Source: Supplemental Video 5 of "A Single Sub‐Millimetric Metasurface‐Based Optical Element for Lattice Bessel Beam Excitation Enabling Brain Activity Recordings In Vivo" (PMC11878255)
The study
The authors design a small flat optical element (a metasurface) that shapes laser light into a row of Bessel beams, build it into a light-sheet microscope, and test it on the brain of living zebrafish larvae.

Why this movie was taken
It is part of the test on living tissue. An elavl3:H2B-GCaMP6s larva, about 5 days old, is embedded in agarose and its spontaneous brain activity is recorded, with no stimulus described. Most neurons carry the calcium reporter GCaMP6s, whose fluorescence changes with neuronal firing. Single panel, horizontal view of the brain, one channel in false colour (presumably dark purple low, yellow high). The paper images pallium, tectum with cerebellum, and medulla; the frames do not say which region this is. Recordings were made at 500 ms per frame for 250 s; no clock is printed, and how the movie's 324 frames map to real time is not stated. Scale bar probably 50 µm (label hard to read).

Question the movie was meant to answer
Can individual neurons be distinguished with this illumination, and does their fluorescence change over time, where and in what pattern?

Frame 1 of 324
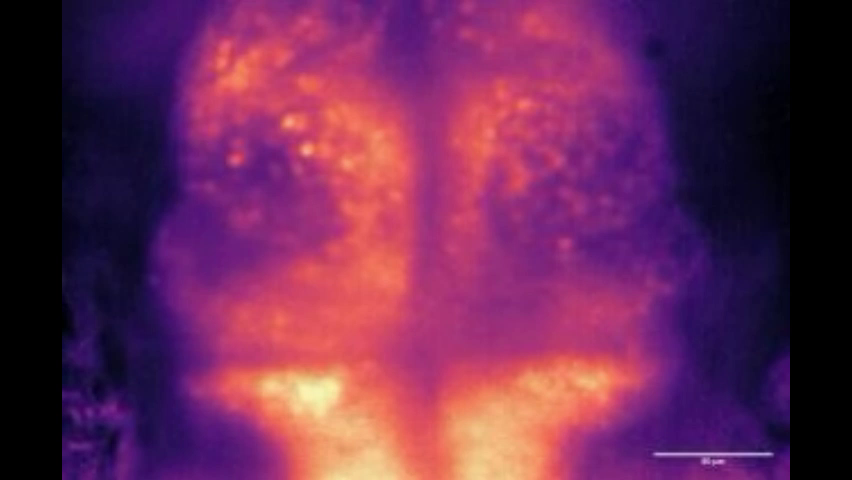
The system is the brain of a living zebrafish larva, with neurons packed on both sides of the midline. The elavl3 promoter drives GCaMP6s in most of them, and the H2B tag holds the reporter in the nucleus. When a neuron fires, calcium enters through voltage-gated channels and spreads into the nucleus, where GCaMP6s binds it and brightens. In other work this nuclear signal rises and decays over seconds, so it reports bursts better than single spikes. With no stimulus described, the recording asks which neurons become active spontaneously, and whether they do so alone or together.

At the start, both hemispheres show many small, round nuclei, clearest in the more distant half from the intensely fluorescent paired region. Smoother, dim zones within each hemisphere are probably neuropil, where axons and dendrites meet but few nuclei lie. If the bar is 50 µm, the roughly 200 µm width favours the forebrain, with the paired region perhaps diencephalic; this is tentative. That region shines most strongly but few cells separate there, so dense nuclei or out-of-focus light could explain it as well as activity. A few nuclei in one hemisphere outshine their neighbours; they may be firing, or simply hold more reporter. Only change over time can tell.

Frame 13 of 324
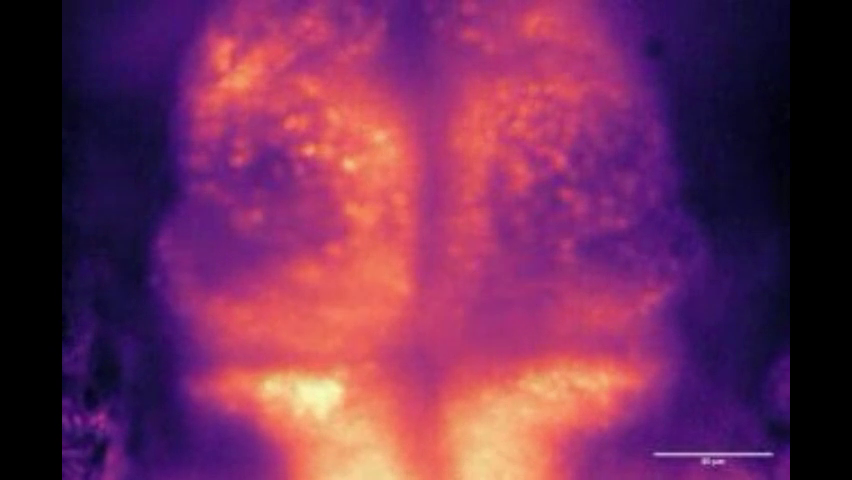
Individual neurons are changing their activity on their own schedules. The few nuclei that outshone their neighbours at the start, around the dim zone of one hemisphere, have lost much of their GCaMP6s signal. One fades within the first few frames, while another stays bright until about frame 9 and then drops. A constant surplus of reporter would not fade like this, so the likelier reading is that these neurons had recently fired in bursts and calcium is now being cleared from cytoplasm and nucleus, releasing GCaMP6s.

As they decline, a few nuclei closer to the midline in the same hemisphere brighten, suggesting new calcium entry. Opposite changes among close neighbours argue against bleaching or a general shift in illumination, although slight axial movement could contribute for single nuclei. The two hemispheres show no common flash. The intensely fluorescent paired region barely changes, so its brightness more likely reflects dense nuclei or blurred light than a burst of activity.

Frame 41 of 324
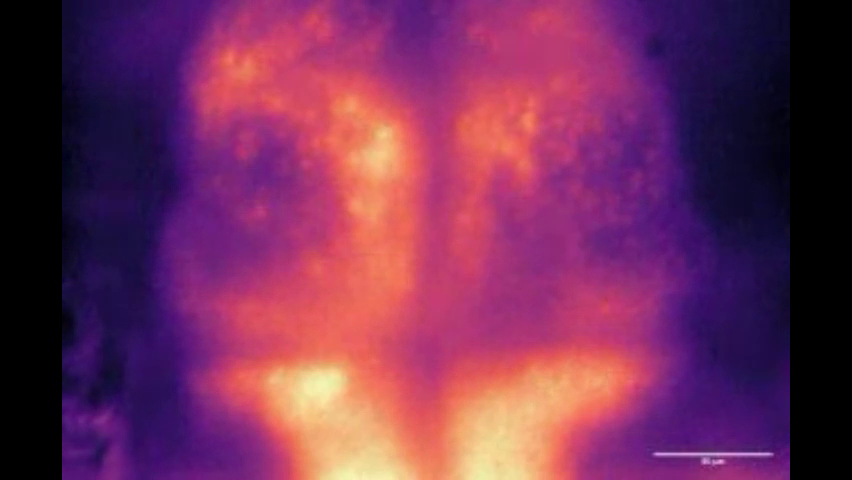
Single neurons in the previously quieter hemisphere now enter bursts at different times. One nucleus far from the bright paired region bursts twice: its GCaMP6s signal rises at frame 22, falls back by frame 28 and returns from frame 32 to 38. A neuron nearer the midline shows a small rise at frame 28 and a stronger one at frame 36, while most nuclei between them stay dim. This suggests calcium entry into selected cells, perhaps sharing input, rather than a wave through the tissue. A few nuclei in the opposite hemisphere also brighten around frame 36, which is too little to show coupling across the midline.

From frame 39 the tissue slips sideways by about 1 µm and, by frame 41, most nuclei have lost their sharp outlines, so the larva has been displaced, perhaps by an attempted movement. Fading of single nuclei here cannot be read as silencing. Yet blur only spreads light, and the average signal beside the midline climbs between frames 39 and 41, on both sides and in the paired region as well. Many neurons have therefore probably begun to take up calcium together, although a changed plane could add to the rise.

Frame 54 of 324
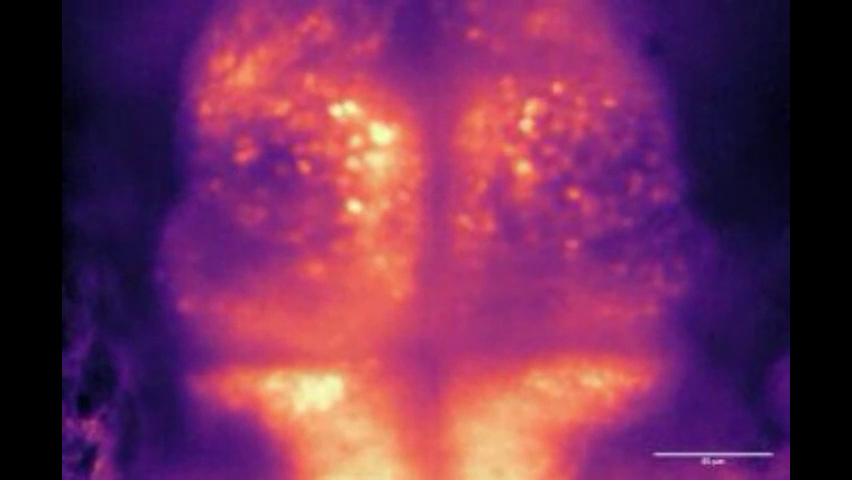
Many neurons on both sides of the midline are now in a raised calcium state together, the first population burst. Focus returns briefly at frame 42 and fully by about frame 45, and the smooth patches resolve into separate bright nuclei that were ordinary in the sharp frame 38, so the burst began within those few frames, as the tissue was displaced. The densest cluster lines the midline in one hemisphere, where average signal rises by about a fifth; opposite, more scattered cells join and the midline strip rises about half as much. The paired region also brightens and peaks near frame 45, so it probably takes part, though haze from neighbouring cells could contribute. An attempted movement could have both shifted the tissue and accompanied the burst, but no movement is seen directly.

Once nuclei are sharp, their GCaMP6s signals diverge. Many in the midline cluster peak around frames 45 to 47 and dim by frame 54, consistent with calcium clearance after firing. In the opposite hemisphere, a lateral neuron fades after frame 47, while one beside an already bright cell brightens by frame 50 and another nearby by frame 54. Such staggered timing suggests shared excitation with cell-specific responses.

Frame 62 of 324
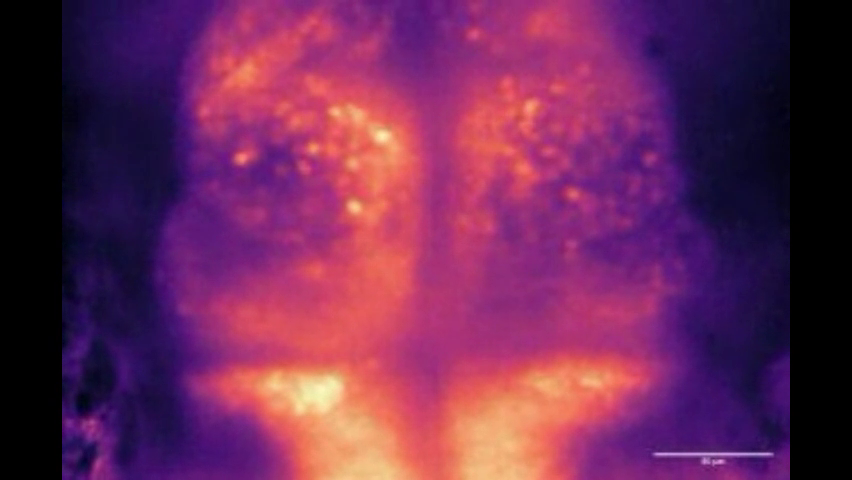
The burst is subsiding on both sides of the midline, with neurons returning toward baseline at different rates. In the midline cluster, the broad patch of active nuclei loses GCaMP6s signal steadily, while its brightest nucleus and one farther toward the paired region fade more slowly and still stand out at frame 62. In the opposite hemisphere, one of the two adjacent bright cells and a cell nearer the paired region drop mainly between frames 55 and 57, while the other member of the pair stays up longer. Pumps and exchangers are probably clearing calcium as firing stops; the slower cells may have fired longer or harder.

Activity has not simply shut off: two nuclei beside the dim zone of the cluster's hemisphere brighten between frames 59 and 62, as does one near the far lateral edge opposite, more weakly. These late rises amid general decline argue against bleaching as the sole cause and suggest independent firing. The paired region also keeps dimming from its peak near frame 45, in parallel with the cluster, as expected if its neurons shared the burst.

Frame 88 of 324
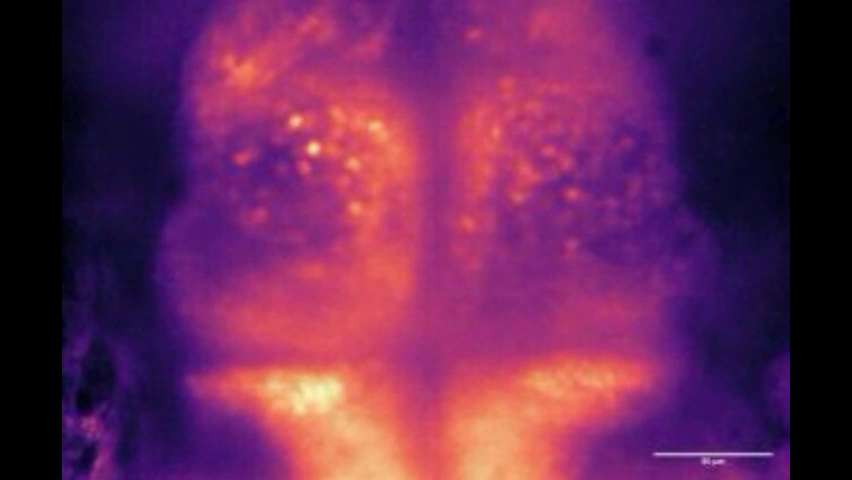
The broad burst has given way to sparse firing, with single neurons entering new calcium transients while their neighbours stay low. In the former midline cluster, the brightest nucleus loses most of its GCaMP6s signal by about frame 71, and the lateral nuclei that rose at frame 62 dim too. The persistent neuron nearer the paired region fades only gradually and remains visible at frame 88, so it probably clears calcium slowly, keeps firing or holds extra reporter.

New activity then appears in several cells of that hemisphere almost at once. One neuron beside the dim zone, unremarkable at frame 79, starts to rise at frame 80, is among the brightest by frame 84 and stays high, while a close neighbour lifts off at about frame 82 and climbs to frame 88. A nucleus next to the faded cluster cell brightens in the same few frames, though it lies well away from the other two. Their nearly shared onset, with the tissue steady, suggests a common input, though three cells cannot establish that. Opposite, only a few nuclei near the midline brighten modestly, without a matching burst.

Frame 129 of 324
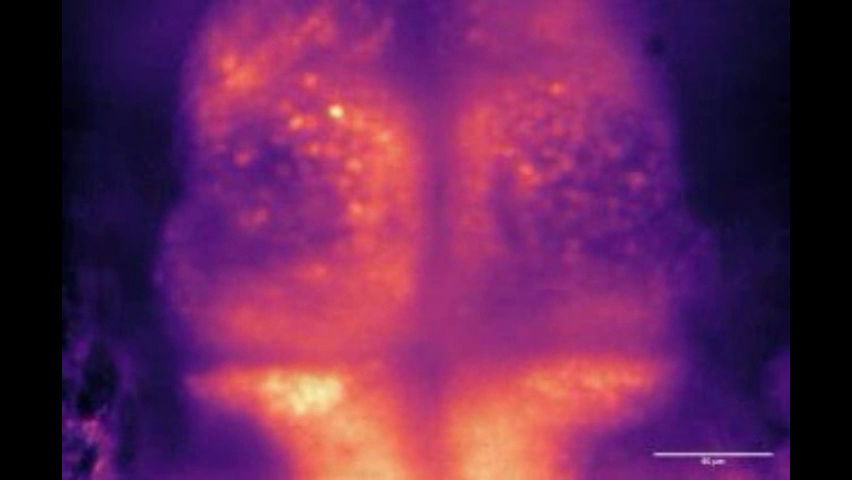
Sparse firing continues, and the set of active neurons keeps changing on both sides of the midline. The two neurons beside the dim zone of the former cluster's hemisphere still shine at frame 95 and then part ways: one loses GCaMP6s signal gradually to frame 129, as expected when firing stops and calcium is cleared, while the other drops by about frame 109 and flares again, less strongly, between frames 118 and 125. Another neuron toward the midline brightens by frame 115, weakens by about frame 122 and outshines all its neighbours at frame 129.

Opposite, a few nuclei near the midline dim early. One farther from the paired region flares at frame 100, decays and flares again at frame 112. Two others in the same area become active from about frame 105, and also peak again at frame 112, so these cells may share input. All three fade by frame 122, and one is active again by frame 126. The lull near frame 122 comes over several frames while the tissue stays in place, so it more probably separates distinct bursts than reflects a loss of focus.

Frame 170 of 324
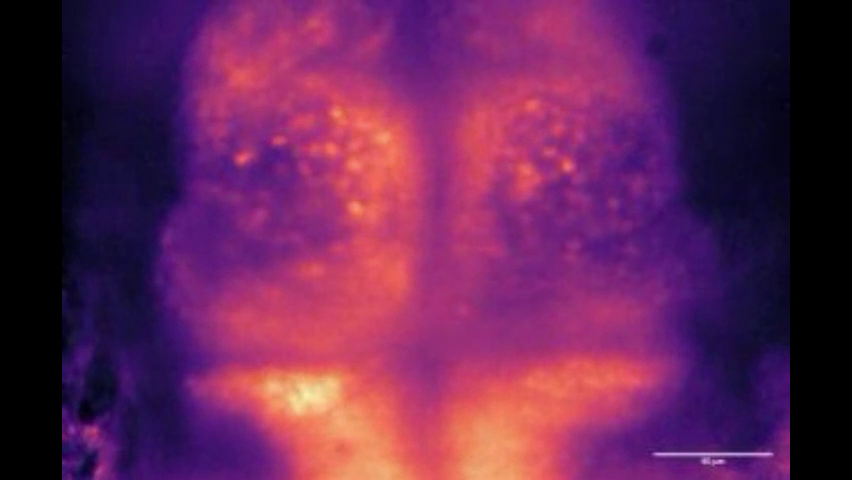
Activity keeps passing to new neurons, and one small group in the hemisphere opposite the midline cluster becomes active almost together. Several neighbouring nuclei there, at the end far from the paired region, are faint at frame 149, rise at frames 155 to 157 and lose most of their GCaMP6s signal by about frame 163, consistent with a brief shared burst and then calcium clearance. A nearby neuron flares slightly earlier, at frame 154. The tissue shifts sideways by less than 1 µm at frame 156, which may exaggerate the jump but would not produce the gradual fall. The group rise is not wholly one-sided: across the midline, the neuron that dominated at frame 129 and one beside the dim zone also rise between frames 155 and 157, so shared input need not be local. The mass of the midline cluster, however, does not join.

That formerly dominant neuron bursts repeatedly rather than simply declining: it weakens by frame 143, is faint at frame 155, peaks at frame 157 and fades by frame 165. By frame 168 the neuron beside the dim zone has become brighter still, and opposite a different neuron, closer to the dim zone, brightens modestly by frame 170. The persistent neuron nearer the paired region still stands out, so prolonged firing or extra reporter now seems likelier than slow clearance alone. The paired region barely changes.

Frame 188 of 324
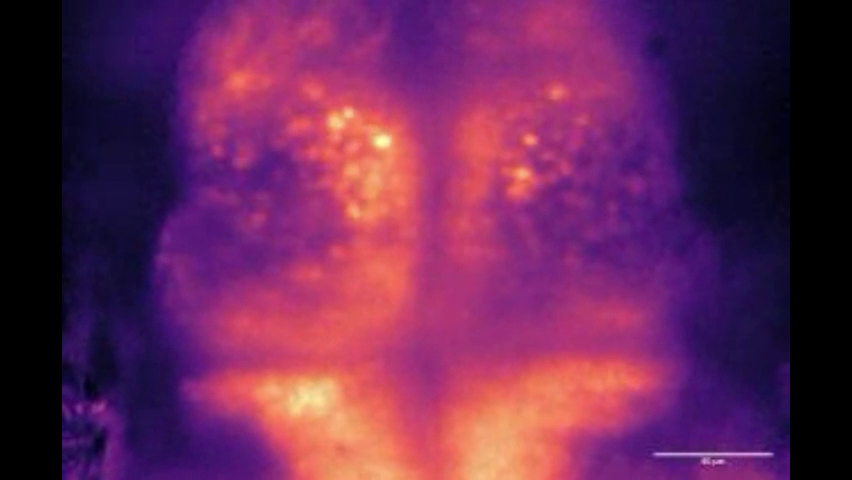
A second shared burst begins, centred again on the midline cluster after a stretch in which single neurons fired in turn. From frame 186 to 188 many cluster nuclei gain GCaMP6s signal together: a patch along the midline and a tight group at the end far from the paired region. Opposite, fewer separate nuclei light up, one of them far from the paired region, but the strip beside the midline rises by a similar fraction, and the paired region brightens slightly. The burst is therefore shared across the midline, with the clearest single cells on one side. All tissue, including structures outside the brain, softens briefly at frame 186, just as the rise starts, so here too a small displacement accompanies the burst; refocusing may exaggerate the jump in single nuclei but not the rise in regional signal. The return of activity to the same cells as near frame 45 suggests a connected group, or one sharing input.

Before this, a cluster neuron toward the dim zone flares at frame 173 and fades by frame 179. One nearer the midline then brightens, dips at frames 185 to 186 and returns to its peak at frame 188, possibly leading the burst. Across the midline, one neuron is bright at frames 173 and 179 and weaker between and after, suggesting repeated bursts. The lateral neurons bright at frame 170 have dimmed.

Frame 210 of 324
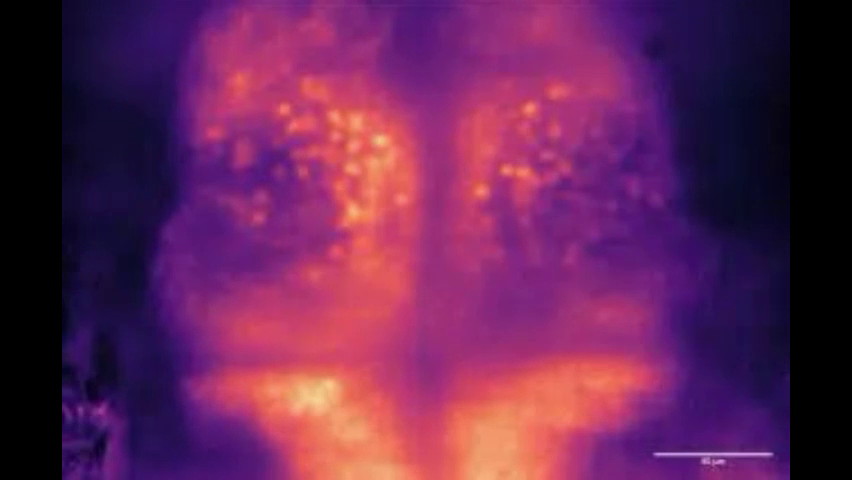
The midline cluster sustains its burst and then fires a stronger volley instead of simply relaxing. After frame 188 some of the tight group far from the paired region loses GCaMP6s signal, while the brightest nucleus stays high and neighbouring cells join by frames 190 to 195. By frame 203 still more are active: the central patch, the far group again, and a neuron at the midline edge that was weaker before. All tissue softens at frame 199, so that dip is not evidence of silence but probably another small displacement, immediately before the volley. Frame 203 also exceeds the sharper frame 195, which supports renewed calcium entry. Recurrent excitation or repeated shared input could cause this.

By frame 210 the cluster is dimming, although its nuclei remain distinct, consistent with calcium clearance after firing. Across the midline, some neurons join the volley and others follow later. A neuron nearer the paired region is active at about frame 195, two adjacent cells stand out at frames 201 to 203 with the volley and persist, another farther from the paired region rises to frame 206, and one beside the midline appears by frame 208, while the cluster is already falling. These staggered rises argue against a common focus or illumination change, and suggest that the hemispheres share excitation but not the exact timing of each cell.

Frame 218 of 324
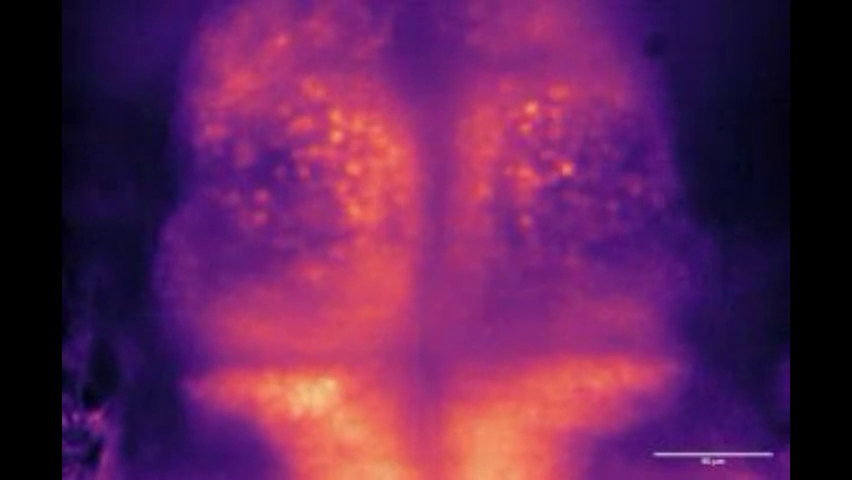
The midline cluster's second burst is winding down cell by cell, as expected if shared drive has ended and each neuron clears calcium from its own peak. The brightest nucleus near the midline loses much of its GCaMP6s signal by frames 213 to 214, whereas the bright one nearest the paired region holds to frame 215 and drops by frame 217. That second cell is probably the persistent neuron of earlier notes; its fall weakens the idea that extra reporter alone kept it bright. Against this decline, one nucleus on the cluster's lateral edge brightens by frame 216, suggesting renewed firing in a single cell.

Opposite, activity is handed to other neurons. The cell beside the midline fades by frame 214 and the adjacent pair weakens. At the end far from the paired region, a neuron already active stays the brightest there, and its immediate neighbour flares at about frames 213 to 216. A neuron nearer the paired region emerges weakly by frame 214, and one farther lateral jumps at frame 218. The tissue stays in place through these changes, so their staggered order is better explained by separate firing than by focus.

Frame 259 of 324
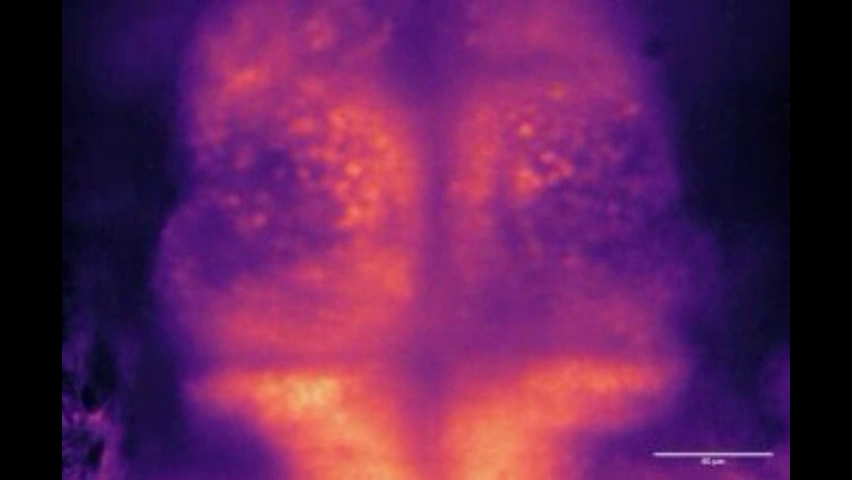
The midline cluster has left its shared burst and returned to firing by single neurons in turn, so the population drive has probably ended while local excitation continues. A nucleus at the cluster's midline edge is brightest at frame 225, and a neighbour farther from the paired region overtakes it at frame 232. By frame 239 activity has moved to two more lateral neurons, one of which dominates at frame 245 before losing much of its GCaMP6s signal by frame 252. This could be a relay through connected cells, but so few neurons could also be firing independently.

Opposite, the bright nuclei at the end far from the paired region have faded by frame 225. A neuron beside them flares at frame 252 and is already weaker at frame 259. A small group beside the dim zone stays bright throughout, suggesting sustained firing or extra reporter. Nuclei look softer at frame 259, so some of the last decline may be focus.

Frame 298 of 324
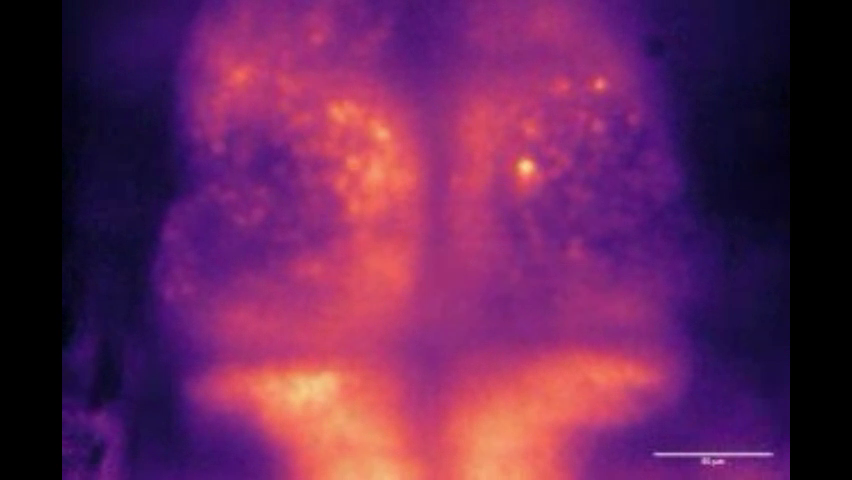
Firing continues cell by cell on both sides until about frame 295, then several neurons rise strongly at once, possibly opening another burst. Around frame 268 a cluster neuron flares and a cell beside the midline opposite rises with it, both fading by about frame 276. One cluster nucleus stands out from frame 279 to beyond frame 291, suggesting prolonged firing. A neuron in the dim zone brightens around frame 279 and fades by frame 291, when a lateral neuron farther from the paired region flares; it is already weaker at frame 298. Opposite, the neuron that flared at frame 252 has faded by frame 265, while the small group beside the dim zone remains moderately bright.

At frame 296, with nuclei still distinct, one neuron in that group more than doubles its contrast, and it far outshines its neighbours at frames 297 and 298. A nucleus near the end far from the paired region rises over the same frames, and the cluster then shows a new bright cell at its midline edge. These neurons probably took up calcium, perhaps from shared excitation. From frame 297 quiet nuclei and tissue outside the brain soften, so a shift in depth is also starting, and some later changes may come from different cells entering the plane.

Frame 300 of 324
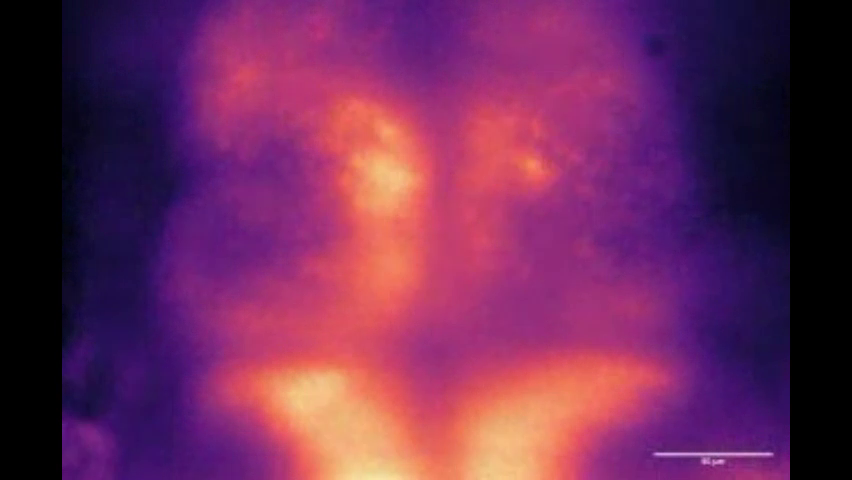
The brain is being displaced, most likely because the larva is attempting a movement or slipping in its agarose, while a population burst is probably starting. In two frames the separate nuclei on both sides blur together and the tissue slides by about 2 µm. Structures outside the brain change too, which neuronal firing could not cause.

The neuron that dominated at frame 298 dims and smears, and the bright nuclei at the far end almost vanish. Nuclear GCaMP6s releases calcium over seconds; one report gives about 3.5 to 4.1 s for this reporter (PMC8154985). A loss this fast and shared fits cells leaving the plane better than silencing.

The midline cluster meanwhile merges into a brighter, smooth patch. Blur alone spreads light without adding any, yet average signal rises by about a seventh in the cluster and almost as much in the strip opposite and in the paired region. As near frame 41, this favours many neurons taking up calcium as the tissue moves, although denser, out-of-focus nuclei could add to it. Refocused nuclei would have to show raised signal to decide.

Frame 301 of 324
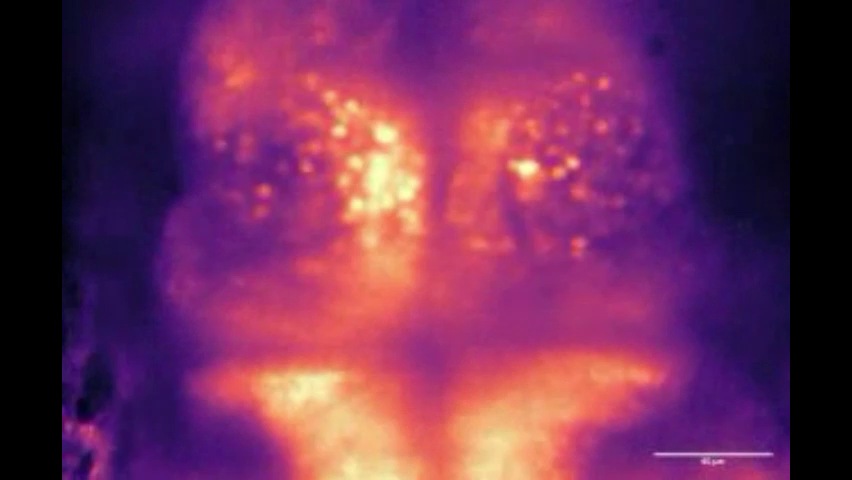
Many neurons on both sides now share a raised calcium state, the third such episode after those near frames 45 and 188 to 203, and the strongest in regional signal. As the tissue settles back into the plane within one frame, the smooth patch resolves into a dense group of nuclei with strong GCaMP6s signal, many more than the single new bright cell at frame 298, though the central ones still merge. The patch therefore probably did hide a burst. The single-frame gain in sharpness is refocusing, since tissue outside the brain sharpens too, but regional signal had been climbing since frame 297, so calcium was already rising while the nuclei were blurred.

Opposite, active cells are more scattered, yet many nuclei and the strip beside the midline are raised as well, and so is the paired region. The neuron that dominated at frame 298 is bright again, so it had left focus rather than fallen silent. As in the earlier bursts, displacement and onset coincide, consistent with activity tied to an attempted movement, though a slightly different plane could contribute.

